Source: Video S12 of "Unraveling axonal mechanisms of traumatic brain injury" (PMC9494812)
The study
The authors grow human neurons, differentiated from H9-derived neural stem cells, in microfluidic chambers where only axons cross a flow channel. A syringe pump pulls medium across the axons at right angles to injure them mechanically, and the authors film the immediate response.

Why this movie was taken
It is part of the tests of axonal function around the injury. Neurons carry Mito-GFP (green, labels mitochondria) and were incubated with TMRE (red, a dye reporting mitochondrial membrane potential); overlap looks yellow. Single merged panel of an axon. The standard protocol is about 30 s of basal flow (10 µL/min), 90 s of injury flow (100 µL/min), then basal flow again; the exact switch times in this movie are not stated. The clock runs from 0 to 299 s. The caption says 2 fps per channel, but only about half of the 600 frames are distinct. Scale bar 10 µm.

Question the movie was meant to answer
What happens to the mitochondrial TMRE signal in the axon before, during and after the injury flow?

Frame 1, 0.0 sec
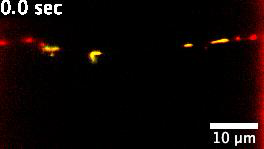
The system is a human axon spanning a flow channel, seen only through its mitochondria. Mito-GFP marks the organelles whether or not they are energised. TMRE, a permeant cation, accumulates in the matrix because respiratory-chain proton pumping keeps it strongly negative inside; that potential drives ATP synthesis and calcium uptake. Flow across the axon will test whether mechanical stress collapses the potential. If it does, TMRE should leave while Mito-GFP stays; losing both would instead suggest movement, defocus or bleaching. Plasma-membrane depolarisation could also lower TMRE, since the cytosol preloads the dye.

At the start the mitochondria are polarised: all the clear Mito-GFP organelles also hold TMRE. They are sparse, about 2–4 µm long, with a stretch of roughly 17 µm between the two groups holding none, as is common in thin axons. Most lie along the axon's path, but one is hooked, perhaps following a bend or a branch. TMRE-only spots toward both ends are probably polarised mitochondria of neurites lacking detectable Mito-GFP. The diffuse TMRE haze at the margins is probably free dye or out-of-focus material near the channel walls, so it says nothing about potential. This should be the basal-flow baseline, although a single frame cannot show flow.

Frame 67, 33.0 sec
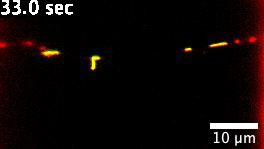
The axon is bowing sideways while its mitochondria stay energised. The organelles on its central span have moved about 0.8–0.9 µm across the axon, slowly after about 11 s and fastest in the last 5–10 s, while the outermost TMRE spots moved only about a third to a half as far. Stage drift would shift everything equally, so this is probably drag bending an axon held at both ends. The late acceleration fits injury flow starting near 30 s, though basal flow may explain the earlier creep.

All the clear Mito-GFP mitochondria still hold TMRE, so this bending has not collapsed their potential. Their spacing along the axon barely changes, so they are carried with it, not transported. A TMRE-only spot near one end is dimmer, but it is also blurred, so defocus could explain that. The hooked mitochondrion's free arm now points along the bowing direction, which favours a side branch trailing in the flow.

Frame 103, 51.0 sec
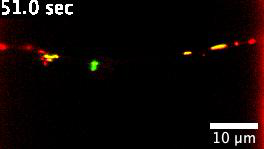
One mitochondrion is depolarising while its neighbours are not. The hooked organelle holds TMRE until about 45 s, loses it slowly at first and then steeply between 49 and 51 s, by when roughly three-quarters is gone. Its Mito-GFP remains, so it has neither left the axon nor gone out of focus. Both arms lose dye together, as expected of one continuous, electrically coupled inner membrane.

The other Mito-GFP mitochondria stay TMRE-positive, which argues against general bleaching or plasma-membrane depolarisation along this axon. The organelle also shortens across the axon, from about 2.7 to 2 µm, as its dye leaves. In mouse axons, single mitochondria shorten or round up and re-elongate during transient redox events, more often after nerve crush (PMC4802380), so this may be a similar contraction. Local calcium entry or permeability-pore opening could drive the loss, but calcium is not measured here, and a reversible depolarisation is still possible. Light on a related dye can itself trigger such events in muscle cells (PMC4244163), so flow need not be the cause. Faint TMRE signal beside it may be released dye.

The axon has crept roughly 0.8–0.9 µm further sideways at midspan, consistent with continued drag. Small, mostly TMRE-only spots shift beside the mitochondrion nearer the end, probably polarised mitochondria in a neurite moving in the flow, though fragmentation cannot be excluded.

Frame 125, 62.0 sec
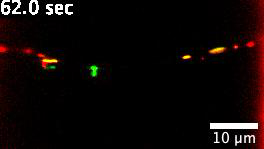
The axon bends further while the hooked mitochondrion stays depolarised. It has now held Mito-GFP with almost no TMRE for over 10 s, so this is not a brief flicker of the potential, though later recovery remains possible. It stays compact and does not visibly swell further.

The other clear mitochondria on the axon remain polarised. The larger one toward the far end faded at 53–54.5 s, but Mito-GFP and TMRE dimmed together and both returned by 58.5 s, so it left focus rather than losing potential. Midspan organelles move about 0.8–1.2 µm sideways and the outermost spots about 0.6 µm, with a quicker step near 56–58 s, consistent with sustained drag.

The small cluster beside the end-side mitochondrion shifts repeatedly, and Mito-GFP now appears in it, so not all of it is TMRE-only as I suggested. Its Mito-GFP-only piece at 62 s lies where TMRE lay at 60 s. It may be a second depolarised mitochondrion, but movement between sequential channel exposures could also separate the signals.

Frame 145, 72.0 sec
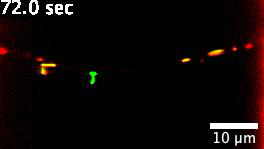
The hooked mitochondrion stays depolarised while flow keeps bending the axon. It has now gone more than 20 s with almost no TMRE, so sustained loss of potential looks more likely than a transient dip. Its Mito-GFP has become a clear T: a short bar on the axon line and a slightly longer, thinner stem pointing along the bowing direction. That weakens my swelling suggestion and favours a stem held in a trailing side branch, though a mitochondrion deforming within a local axonal bulge is possible.

The other clear Mito-GFP mitochondria remain polarised, although they ride the same bending axon. This organelle moves about 1.2 µm sideways, the end-side one about 0.9 µm, and the outermost spots about 0.4 µm, so the drag has not relaxed.

I should withdraw the possible second depolarised mitochondrion: the fluttering cluster's Mito-GFP again overlaps TMRE by 72 s, so motion between channel exposures probably separated them. One blurred TMRE-only spot nearer the end fades gradually; without Mito-GFP, defocus and depolarisation cannot be distinguished.

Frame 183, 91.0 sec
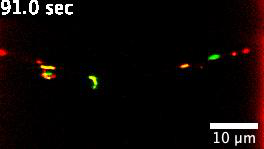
A second mitochondrion depolarises while the first repolarises, so potential loss here is local, staggered and, at least once, reversible. The larger far-end organelle matches its TMRE-positive neighbours at 78.5 s, loses TMRE from about 80 s and has almost none by 91 s. Its Mito-GFP stays bright, so this is not the earlier focus loss. It also shortens, from about 3 to 2.5 µm, as its dye leaves, so both losses come with shortening, like the contractions described in mouse axons (PMC4802380). The mitochondrion next to it keeps strong TMRE, which argues against general bleaching or axon-wide failure.

TMRE returns to the hooked mitochondrion from about 84.5 s, while the far-end one is still losing it. By 91 s it has regained about two-thirds of its starting TMRE relative to Mito-GFP, except toward the stem's tip. I leaned toward sustained loss, but its inner membrane can clearly rebuild a gradient after about 33 s. Transient permeability-pore opening or a passing calcium load would fit; neither is measured, and light-induced dye toxicity remains possible.

The hooked and far-end mitochondria shift another 0.8–1.2 µm or so, but the end-side one only about 0.4 µm. The far-end TMRE spots also move about 1 µm, perhaps because that end's attachment is yielding.

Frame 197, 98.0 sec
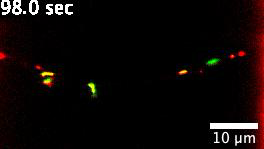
The axon is yielding faster to the drag, while its mitochondria hold the states they had just reached. Midspan organelles and the end-side mitochondrion move another 1.3–1.4 µm sideways in 7 s, well above their recent rate and mostly after 94.5 s. The axon or its attachments are probably giving way. The outermost far-end TMRE spot also shifts about 1 µm toward midspan, closing on its neighbour, perhaps as axon is drawn into the bow, though transport or a separate neurite could explain it.

The hooked mitochondrion stays repolarised despite this faster bending, so bending alone does not set its potential. Its stem tip still shows mainly Mito-GFP and is blurred by movement. Its bar shortens, perhaps as it is pulled into the putative side branch.

The far-end mitochondrion remains depolarised and contracted: its faint outline spreads to almost 3 µm, probably through motion blur, but its bright core stays at about 2.2–2.6 µm. Its neighbour keeps TMRE, as does the fluttering cluster.

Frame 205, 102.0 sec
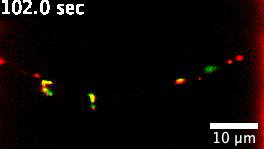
The axon gives way faster still, but no clear Mito-GFP mitochondrion visibly changes its potential. Midspan mitochondria move about 2 µm sideways in 4 s, more than twice their previous rate, against about 1 µm for the outermost spots. All the far-end organelles also shift roughly 0.4–0.6 µm toward midspan together. That supports axon being drawn into the bow over my alternative of independent transport.

The far-end mitochondrion stays depolarised; its Mito-GFP dims from about 101 s and is clearly broader by 102 s, probably from defocus. Its neighbour keeps TMRE, with a small offset expected from motion between channel exposures.

The hooked mitochondrion stays polarised. Its stem tip now appears as a separate bead with both signals, so the tip probably holds potential too. A thin neck or fission could explain the gap, but one frame cannot tell. The cluster beside the end-side mitochondrion keeps fluttering, and a TMRE-only piece swings out at 100.5 s, as expected of a loose trailing neurite.

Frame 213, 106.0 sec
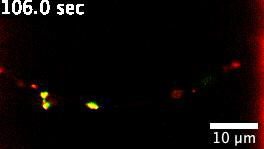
The hooked mitochondrion abruptly loses its stem while staying polarised. At 102.5 s it still ends in a distal bead; half a second later it is one compact, TMRE-filled body, about 2.5 µm long and lying along the axon, and it keeps that form to 106 s. So rapid a change suggests mechanical release, perhaps the putative side branch being drawn into the shaft or the axon straightening. No separate piece remains visible, which weakens the fission idea, although a tip lost from focus or swept away cannot be excluded.

The axon keeps yielding: the end-side and far-end mitochondria move about 2.4–2.6 µm sideways, and the outermost spots 1.4–1.8 µm.

From about 102.5 s the far-end organelles fade and broaden. The depolarised one dims in Mito-GFP and its neighbour in both signals, so that stretch has probably tilted out of focus; their potential cannot be judged now. The end-side mitochondrion looks shorter but remains polarised.

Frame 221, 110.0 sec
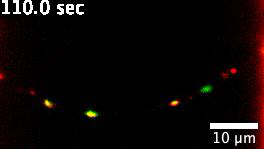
A piece of the preparation tears away: the fluttering cluster is swept off downstream while its mitochondria still hold TMRE. It stretches away from the end-side mitochondrion at 106–107.5 s, breaks loose around 108 s and is gone by 108.5 s. At 108 s its Mito-GFP and TMRE images lie about 3.5 µm apart, each as a larger and a smaller piece, so fast motion between channel exposures explains the split, not depolarisation. This fits a thin tether or loose neurite snapping; membrane rupture cannot be seen.

The end-side mitochondrion stays polarised and realigns with the axon. It and the hooked mitochondrion slow sideways after the release, while far-end organelles do not, so losing the cluster may have relieved local drag.

The far-end stretch is back in focus: one mitochondrion is still depolarised, with Mito-GFP but almost no TMRE, beside a TMRE-filled neighbour. That confirms the earlier fading was focus and that its loss of potential has lasted nearly 20 s.

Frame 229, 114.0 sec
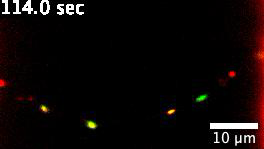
The axon keeps yielding, but now unevenly, and the mitochondria hold their states. The hooked mitochondrion moves about 2.3 µm sideways and the far-end pair nearly 2 µm, while the end-side one moves only about 1.2 µm, mostly before 111.5 s. The relief of drag I suggested after the cluster's loss therefore holds, if at all, only for the end-side mitochondrion.

That organelle then shifts toward its own end, widening its gap to the hooked mitochondrion from about 9.2 to 10.5 µm. The depolarised one also separates from the outermost far-end spot by about 1.3 µm. The axon is probably stretching or unfolding slack there, although organelle slippage, or a spot in a separate neurite, could contribute.

Far-end organelles dim in both signals at 111.5–112.5 s as near-end TMRE-only spots sharpen, then this reverses: a focus change. It favours defocus for the earlier near-end fading. In focus again, the depolarised mitochondrion still lacks TMRE; its neighbour, the hooked and the end-side mitochondria retain it.

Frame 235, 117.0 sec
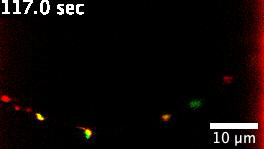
The near end of the axon is now giving way fastest. The outermost TMRE-only spot there moves roughly 3 µm sideways and the fainter pair about 2 µm, against 1.7 µm for the end-side and hooked mitochondria and 1.1–1.2 µm at the far end. These spots now line up with the axon, so they may belong to it or to a neurite bundled with it. The gap between hooked and end-side mitochondria stays near 10.5 µm, so its earlier stretching has paused.

The hooked mitochondrion puts out a thin TMRE-bearing tail toward the end-side one from 114.5 s. It persists, so it is probably a polarised tubule being drawn along the axon, though another mitochondrion coming into focus is possible. The body flutters: TMRE leads Mito-GFP in some frames and trails in others, so the TMRE-poor tip at 117 s is probably motion, not depolarisation.

Far-end organelles lose focus again, leaving their potential unreadable; the end-side mitochondrion stays polarised.

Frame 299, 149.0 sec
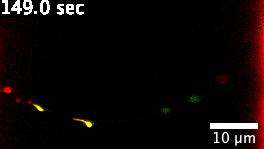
The axon stops yielding and begins to recoil, probably because injury flow ended near 120 s and its stored tension now outweighs the drag. It bows up to about another 1 µm until roughly 120–122.5 s, then midspan mitochondria creep back about 2.3–2.8 µm by 149 s. That is slow, as expected of a viscoelastic axon, and only a fraction of the accumulated bow. The gap between the depolarised mitochondrion and the outermost far-end spot shrinks from about 8.4 to 7.3 µm, so that stretching was largely recoverable.

The hooked mitochondrion's Mito-GFP and TMRE coincide in most frames from 133 s, so its fluttering has eased and it is polarised, although the two signals split once more at 141.5 s. Both signals now fill its tail, favouring one continuous tubule over a second organelle.

Lower drag does not restore every mitochondrion. Back in focus at 138.5–143.5 s, the depolarised one still has bright Mito-GFP with very little TMRE, about 60 s after loss began. Its neighbour holds TMRE then, but defocus makes it unreadable at 149 s.

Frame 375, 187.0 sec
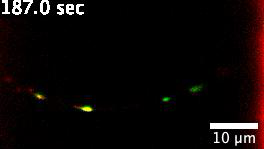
The two far-end mitochondria move in opposite directions during recovery: the smaller one depolarises while the larger one starts to repolarise. In the smaller one, TMRE relative to Mito-GFP stays near its earlier level at 152–156 s, then falls to about a third of that by 170–185 s. In the larger one, it rises roughly threefold from about 156 s to 185 s, although the organelle still looks TMRE-poor more than 100 s after its loss began. Both are mostly blurred, and at 187 s focus moves between channel exposures, so that frame exaggerates their lack of TMRE. Shared defocus or bleaching should not push neighbours 6.5 µm apart in opposite directions, so local control of each organelle is likelier. Calcium loading or pore opening in one and renewed proton pumping in the other could explain this; neither is measured.

The hooked mitochondrion keeps strong TMRE, which argues against axon-wide collapse. The end-side one remains polarised, but its TMRE slips by about a fifth relative to Mito-GFP from about 168 s while Mito-GFP stays sharp; at 187 s both signals dim together through focus. The outermost far-end TMRE-only spot is fainter than when last sharp, but dye loss there remains uncertain.

The axon recoils about another 3 µm at the hooked mitochondrion, slowing from about 0.13 to 0.04 µm/s, consistent with viscoelastic relaxation. That organelle's body lengthens while its tail shortens, perhaps reabsorbing it.

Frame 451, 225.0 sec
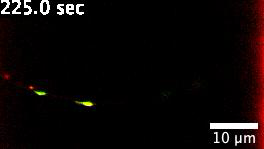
Both far-end mitochondria are polarised again, so their losses were reversible. When that stretch comes sharply into focus at 216–219 s, the larger one, the first there to lose TMRE, holds it strongly. Its signal had been climbing since before 187 s, so its membrane seems to have rebuilt the gradient gradually, over tens of seconds, not in the few seconds the hooked mitochondrion needed. It is also back to about 3 µm long, as expected if its shortening was a contraction tied to lost potential. The smaller neighbour has regained most of its TMRE, which makes its dip transient too. Renewed proton pumping after a calcium load or pore opening would fit; neither is measured.

At that same moment the defocused hooked mitochondrion shows mainly Mito-GFP, yet it is TMRE-filled at 212.5 and 225 s. Defocus can therefore cut apparent TMRE by about a third relative to Mito-GFP. The neighbour's dip was deeper than that and ran opposite to its companion's rise, so I still read it as real, with timing less certain because of the blur.

The end-side mitochondrion loses more TMRE relative to Mito-GFP from about 200–206 s, while its Mito-GFP and the adjacent TMRE-only spot stay sharp. Partial depolarisation is likely, though focus could contribute. Midspan recoils only about 1 µm, so relaxation is nearly spent.

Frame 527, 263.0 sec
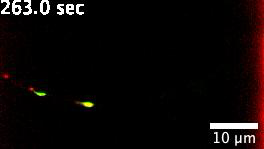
The axon finishes relaxing: the hooked and end-side mitochondria shift no more than about 0.2 µm and keep their spacing. They reach their least bow around 235–240 s and then edge back downstream, so stored tension and the remaining drag are probably near balance, leaving the axon still bowed.

The end-side mitochondrion's potential appears partly reduced and still slipping. Its TMRE is low relative to Mito-GFP at 225–231.5 s, rises at about 235–240 s, then is lower again from 244 to 263 s. Focus may contribute to that brief rise, because the near-end TMRE-only spot brightens too. However, that spot is bright again at 256.5 s while the organelle remains TMRE-poor, so focus alone explains the deficit less well than I suggested. Intermittent pore opening or calcium uptake could make the potential waver; neither is measured.

The hooked mitochondrion holds TMRE whenever it is sharp, which again argues against axon-wide failure or general bleaching. It dims only as focus shifts, and at 247–249 s that shift brings the far-end pair briefly into view. Both carry TMRE with their Mito-GFP, the larger one fully despite some blur, so its recovery has lasted about 30 s since it was last seen sharply; the pair is then too defocused to judge.

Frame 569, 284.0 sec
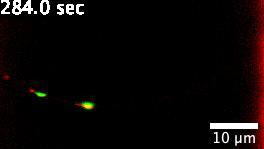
The end-side mitochondrion depolarises further, so its deficit now looks sustained rather than wavering. It keeps bright Mito-GFP throughout, but TMRE relative to it drops by another fifth or so at about 268–270 s and stays there, extending the low phase that began at 244 s to about 40 s. The TMRE-only spot beside it stays visible and the hooked mitochondrion is filled with dye until at least 280.5 s. A local fault, such as calcium loading or partial proton leak, would fit better than failure along the whole axon, but neither is measured. Its thin extension toward that spot also shortens, perhaps by slight retraction.

The hooked mitochondrion's tail sharpens at 270–280.5 s and carries both signals, as expected of one polarised tubule. At 284 s its body broadens and Mito-GFP separates sideways from TMRE, most likely through motion or refocusing between channel exposures, not dye loss.

The axon is nearly stationary, creeping about 0.3 µm or less downstream at midspan. The far-end pair is too faint to judge.

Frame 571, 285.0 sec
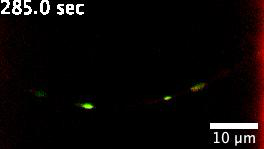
Both far-end mitochondria are polarised late in recovery, so the return of potential first seen sharply at 216–219 s has either lasted or happened again. As that stretch comes back into focus at 284.5–285 s, the larger organelle, the one that lost TMRE at 80–91 s, holds it along with its Mito-GFP, and so does its smaller neighbour. Its respiratory chain can therefore probably still pump protons against any leak, which fits a reversible permeability-pore opening or calcium load better than permanent membrane failure. Apart from a blurred TMRE-positive glimpse near 247–249 s, that stretch was hidden by defocus in between, so renewed dips cannot be excluded.

The hooked mitochondrion's two signals coincide at 284.5 s, supporting motion or refocusing as the cause of their split. It looks TMRE-poorer at 285 s, but this also happened at 216–219 s when the far end sharpened, so focus is the likelier reason. The end-side organelle fades with the same shift, leaving its weak polarisation unreadable. The axon itself barely moves.

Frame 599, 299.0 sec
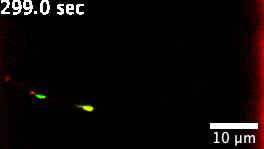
The axon ends the recording still bowed, with most of its clear mitochondria polarised and one persistently TMRE-poor. The end-side organelle is sharply focused from 292 to 299 s, yet holds bright Mito-GFP and under half the TMRE, relative to it, that it had at the height of the bow near 120 s, beside a TMRE-only spot that is still visible. Defocus therefore cannot explain its deficit, although it was unreadable around 285–290 s. Local calcium loading or proton leak remains a guess.

The hooked mitochondrion is TMRE-filled again from 292 s, confirming that its poor signal at 285 s was focus. The larger far-end mitochondrion holds strong TMRE at 287–289.5 s, strengthening the case for recovery. Its smaller neighbour looks TMRE-poor at 287.5 s, but its Mito-GFP fades too and both return by 289.5 s, so focus is the likelier cause. Both then leave focus.

Recoil is over and has slightly reversed: midspan creeps about 0.4–0.6 µm downstream here, adding to a slow drift since about 240 s. The outermost near-end spot moves only about half as far, so this is probably renewed bending under remaining flow rather than stage drift. Overall, potential loss was staggered between organelles and often reversible, not an axon-wide collapse, though one movie cannot prove that flow caused each loss.

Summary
The axon's mitochondria pump protons to keep a negative matrix. TMRE reports that potential and Mito-GFP shows each organelle whatever its state. At 0 s all clear Mito-GFP mitochondria are polarised. By 33 s the axon bows sideways, probably under drag, carrying them with it. It yields faster after about 94.5 s, a side cluster tears off near 108 s, and midspan has moved roughly 15–17 µm by 120–122 s. It then recoils, probably because injury flow has ended, until about 240 s, and creeps slightly downstream afterwards, remaining bowed by about 10–11 µm at 299 s.

Potential fails organelle by organelle. The hooked mitochondrion loses TMRE at 45–51 s and regains it from about 84.5 s. The larger far-end one loses it at 80–91 s, stays depolarised at 138.5–143.5 s, recovers gradually from about 156 s and is TMRE-filled at 216–219 s. Its smaller neighbour dips at about 156–190 s and largely recovers by 216–219 s. The end-side one weakens stepwise from about 168 s and is TMRE-poor at 299 s. Calcium loading or permeability-pore opening could explain this; neither was measured.

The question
The movie answers this partly. Before the probable injury flow, every clear Mito-GFP mitochondrion holds TMRE (0 s). During it, two lose TMRE at different times while keeping Mito-GFP (51, 91 and 110 s), and neighbours stay polarised, arguing against axon-wide collapse or general bleaching. The first recovers from 84.5 s, probably before flow falls. Afterwards the second recovers and is TMRE-positive at 216–219 and 284.5–289.5 s, its neighbour dips and returns, and the end-side one becomes persistently TMRE-poor (244–299 s). Unstated switch times, defocus, which can lower TMRE while Mito-GFP remains, and the lack of a no-flow control prevent attributing each loss to flow.

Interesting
First, one mitochondrion can lose TMRE while another a few micrometres away keeps or even regains it. Two shorten as they lose it, and the far-end one is longer again once polarised, resembling the mitochondrial contractions that increase after nerve crush in mouse axons (PMC4802380). The trigger is probably local, such as a calcium microdomain or transient pore opening, but light acting on a closely related dye also triggers reversible depolarisation in muscle cells (PMC4244163). I am confident of the pattern, not the cause. Matrix-calcium imaging, cyclosporin A and no-flow controls under the same illumination would test it.

Second, the axon yields abruptly and recoils incompletely. Attachments or cytoskeleton may have given way; moderately sure of the mechanics, unsure of the site. Labelling membrane, microtubules and adhesions, with stepped flow and longer recovery, could locate it.

Third, the hooked mitochondrion loses its stem within about half a second (102.5–103 s) while polarised, then carries a TMRE-filled tail. Tension or a retracting side branch may reshape it without fission. The shape change is clear, but losing the tip from focus or by fission remains possible. Fast volumetric imaging with a membrane label and matrix photoactivation would show continuity.

